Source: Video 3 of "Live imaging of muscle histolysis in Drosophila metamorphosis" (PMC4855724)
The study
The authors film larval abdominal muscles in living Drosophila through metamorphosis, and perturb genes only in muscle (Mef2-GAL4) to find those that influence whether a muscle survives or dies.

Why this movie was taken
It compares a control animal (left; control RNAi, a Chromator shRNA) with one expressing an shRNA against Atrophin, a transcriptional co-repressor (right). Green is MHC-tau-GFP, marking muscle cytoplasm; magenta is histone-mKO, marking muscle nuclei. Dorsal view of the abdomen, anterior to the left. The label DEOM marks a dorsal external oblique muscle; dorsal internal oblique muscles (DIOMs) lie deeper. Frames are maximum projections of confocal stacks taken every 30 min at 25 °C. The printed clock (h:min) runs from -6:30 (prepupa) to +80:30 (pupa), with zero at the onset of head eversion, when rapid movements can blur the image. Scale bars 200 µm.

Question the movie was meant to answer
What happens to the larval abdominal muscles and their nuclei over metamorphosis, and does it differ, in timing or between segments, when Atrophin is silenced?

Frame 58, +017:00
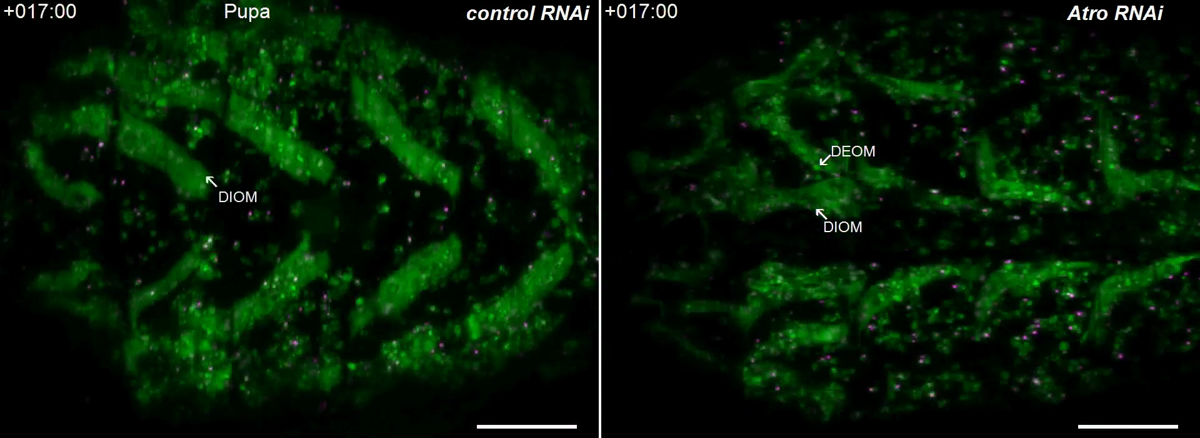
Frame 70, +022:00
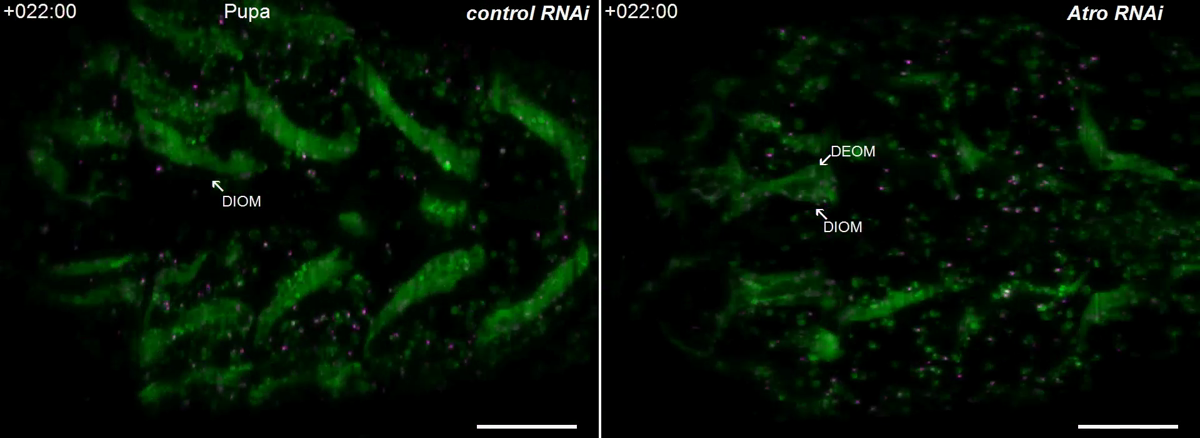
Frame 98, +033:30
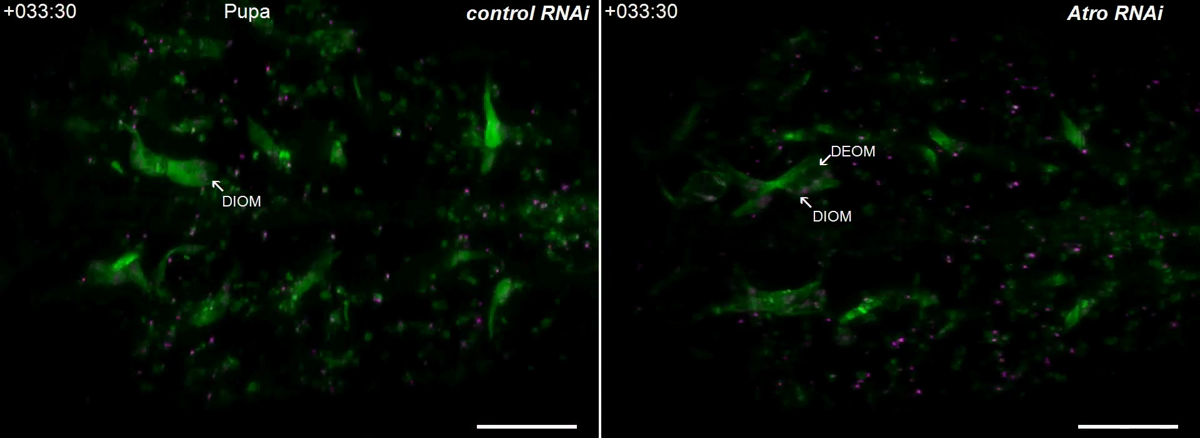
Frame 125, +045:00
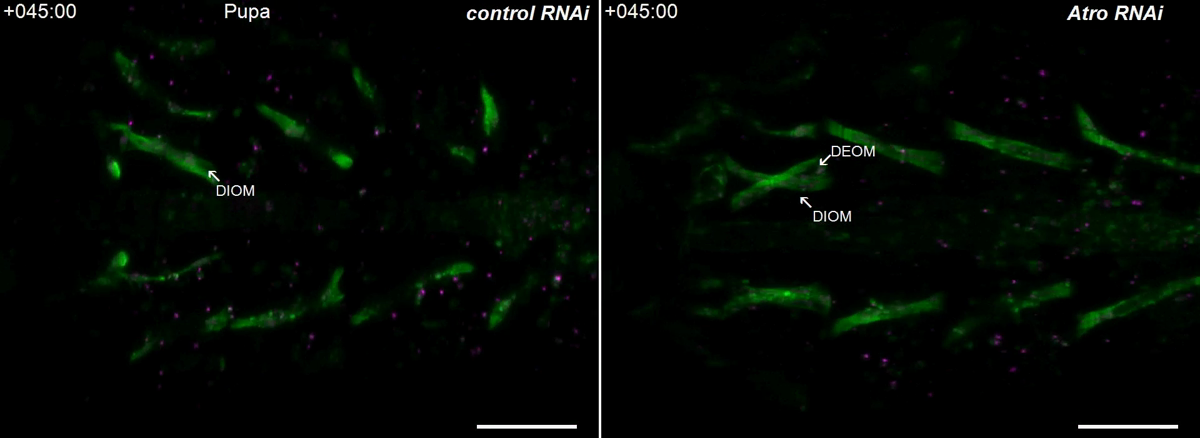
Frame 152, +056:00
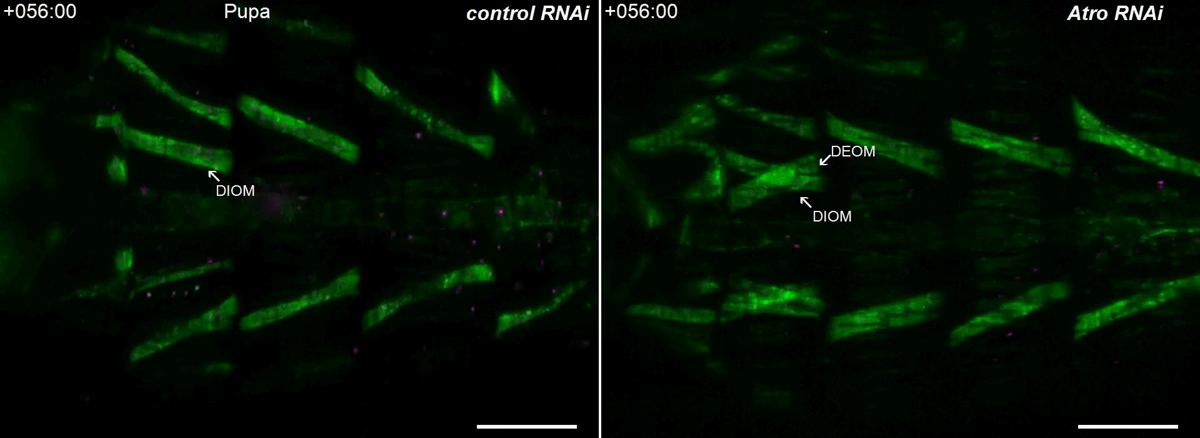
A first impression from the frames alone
A control DIOM looks severed for more than half a day, then becomes one continuous fibre again. Seen: the fibre is a continuous elbow at +28:00. At +30:30 it shows a gap, with bright grains and nuclei at the facing ends. Two pieces of changing shape then persist, the posterior one rounding like a retracted stump. A dim bridge appears by about +45:30, a narrow beaded link by +48:00 and a full-width fibre by +50:30. The next DIOM rejoins later. The gap is already present at +30:30, before the general dimming. Inference: the likeliest readings are an extremely thinned middle or a middle dipping below the scanned depth. Local histolysis followed by refusion or myoblast-aided repair would be new, and the grainy, blunt ends keep it open.

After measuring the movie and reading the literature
Muscle that looks cut is probably only hidden
In one normal fly pupa the middle of a surviving body-wall muscle disappears from view for about 15 hours and then returns; because it reappears whole for one frame in between, and similar gaps occur in two other control animals, it was more likely hidden or faint than cut and rejoined.

Persistent dorsal muscles (DIOMs) of the fly pupa thin, rotate and later grow back. The first reader saw one control DIOM apparently cut in two for more than half a day, then whole again, and favoured thinning or sinking while leaving severing and repair open.

The deciding test, following the fibre through the z-stack or watching label pass between the pieces, cannot be done on these projections. A substitute, asking whether the gap holds a faint link brighter than size-matched background, was negative: 0 of 29 gap frames reached the 95th percentile. An earlier, biased measure had suggested the opposite and is withdrawn.

The appearance itself is real. In the upper A3 fibre the brightest path between the pieces falls to 9% of their brightness by +30:30 and recovers gradually from +45:30. Overall brightness had not fallen when the gap opened.

Severing is nevertheless unlikely. In 1 of 30 gap frames, frame 101 at about +35:00, an arch of full fibre width joins the pieces, and it is gone in the next frame. Six of 267 random pairs score as high, so the shape of the arch, judged by eye, matters more than the score. The neighbouring A4 fibre shows a bridge at frames 82 and 86 but not at 81, 83, 87 or 88. Gaps that later close occur in control panels of 3 of 3 movies. In the Video 2 control the missing middle looks like a broad blurred band, above the null median in 11 of 11 frames but never above the 95th percentile.

I conclude that the fibre probably stayed continuous (about 82%), its middle hidden or dimmed while slack and thin. What hid it is untested: inward bowing, covering tissue and light scattering are inferences. Extreme thinning or loss of label alone gets about 12%, true severing with repair about 5%.

The source paper does not discuss this in the text I read. Fig. 7a prints control A4 fibres with dim middles at +37 h that are whole at +55 h; Fig. 8 skips the period; Fig. 9c scores no control DIOM1 death in A2-A4, 38 per segment; Fig. 10 shows atrophy then growth with no break. The nearest paper opened, PMC4785973, describes the atrophy and change of shape and position. What remains is a caution, limited to the three control animals seen: a gap in these projections should not by itself be scored as breakage.

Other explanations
1. Continuous, but the middle is so thin or poor in tau-GFP that it is not detected, with no cover: about 12%. For: atrophy stage; first recovered link is narrow and beaded; negative faint-link test. Against: full width at frame 101; broad blurred middle in Video 2. Thinning may also contribute to the main reading. 
2. Truly severed, then refused or repaired: about 5%. For: blunt, grainy ends; changing stump shapes; corridor indistinguishable from background in 0 of 29 frames at the 95th percentile. Against: link in 1 of 30 gap frames, A4 flicker, recurrence in 3 of 3 control panels. Nuclear condensation and nuclear number were not measured, so they count neither way. 
3. Display scaling, dimming or splicing: about 1%. Against: ends stay at about 90-170 while the middle is near 6; left-panel mean brightness is 16.9 at frame 87 and 17.4 at frame 90, so the gap opens before the dimming.

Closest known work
Nearest: PMC4785973 (passages opened): same group and muscles; atrophy, rotation and change of shape, position and orientation, then growth, with orthogonal depth views. Differs: no vanishing middle in the passages read. PMC3521216 (passages opened): same preparation; outer muscles occlude inner ones early and mobile dead fragments confuse segmentation; differs in stage and in what covers the fibre. PMC5504860 (passages opened): nuclei move toward the fibre centre and sarcolyte nuclei lie around it. PMC4290658 (passages opened): manual outlining of these muscles; no gap passage found. Search results only, not opened: PMC10422711 (fusion of human myofibre branches), PMC5249261 and PMC12349898 (autophagy in remodelling). Left as new: only a caution that mid-pupal gaps in projections of these fibres come and go; no new biology shown.

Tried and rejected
A check corridor brightness (25 of 30 above background): rejected, because a maximum over rows was compared with medians; the matched null reverses it. That null is conservative, since its boxes include other muscles and sarcolytes. Fixed-seed path scores on other fibres: control A4, Atro A3 and Video 2 lower A3 gave low or jumping values even where the fibre is visibly whole, because seeds fell on debris or off the fibre; so the a check series are not used as evidence, including those that happened to agree. Kymographs were contaminated by label text and debris. Duplicate frames do not explain the gap. A check cropped off the labelled Video 2 fibre and was replaced by a check.

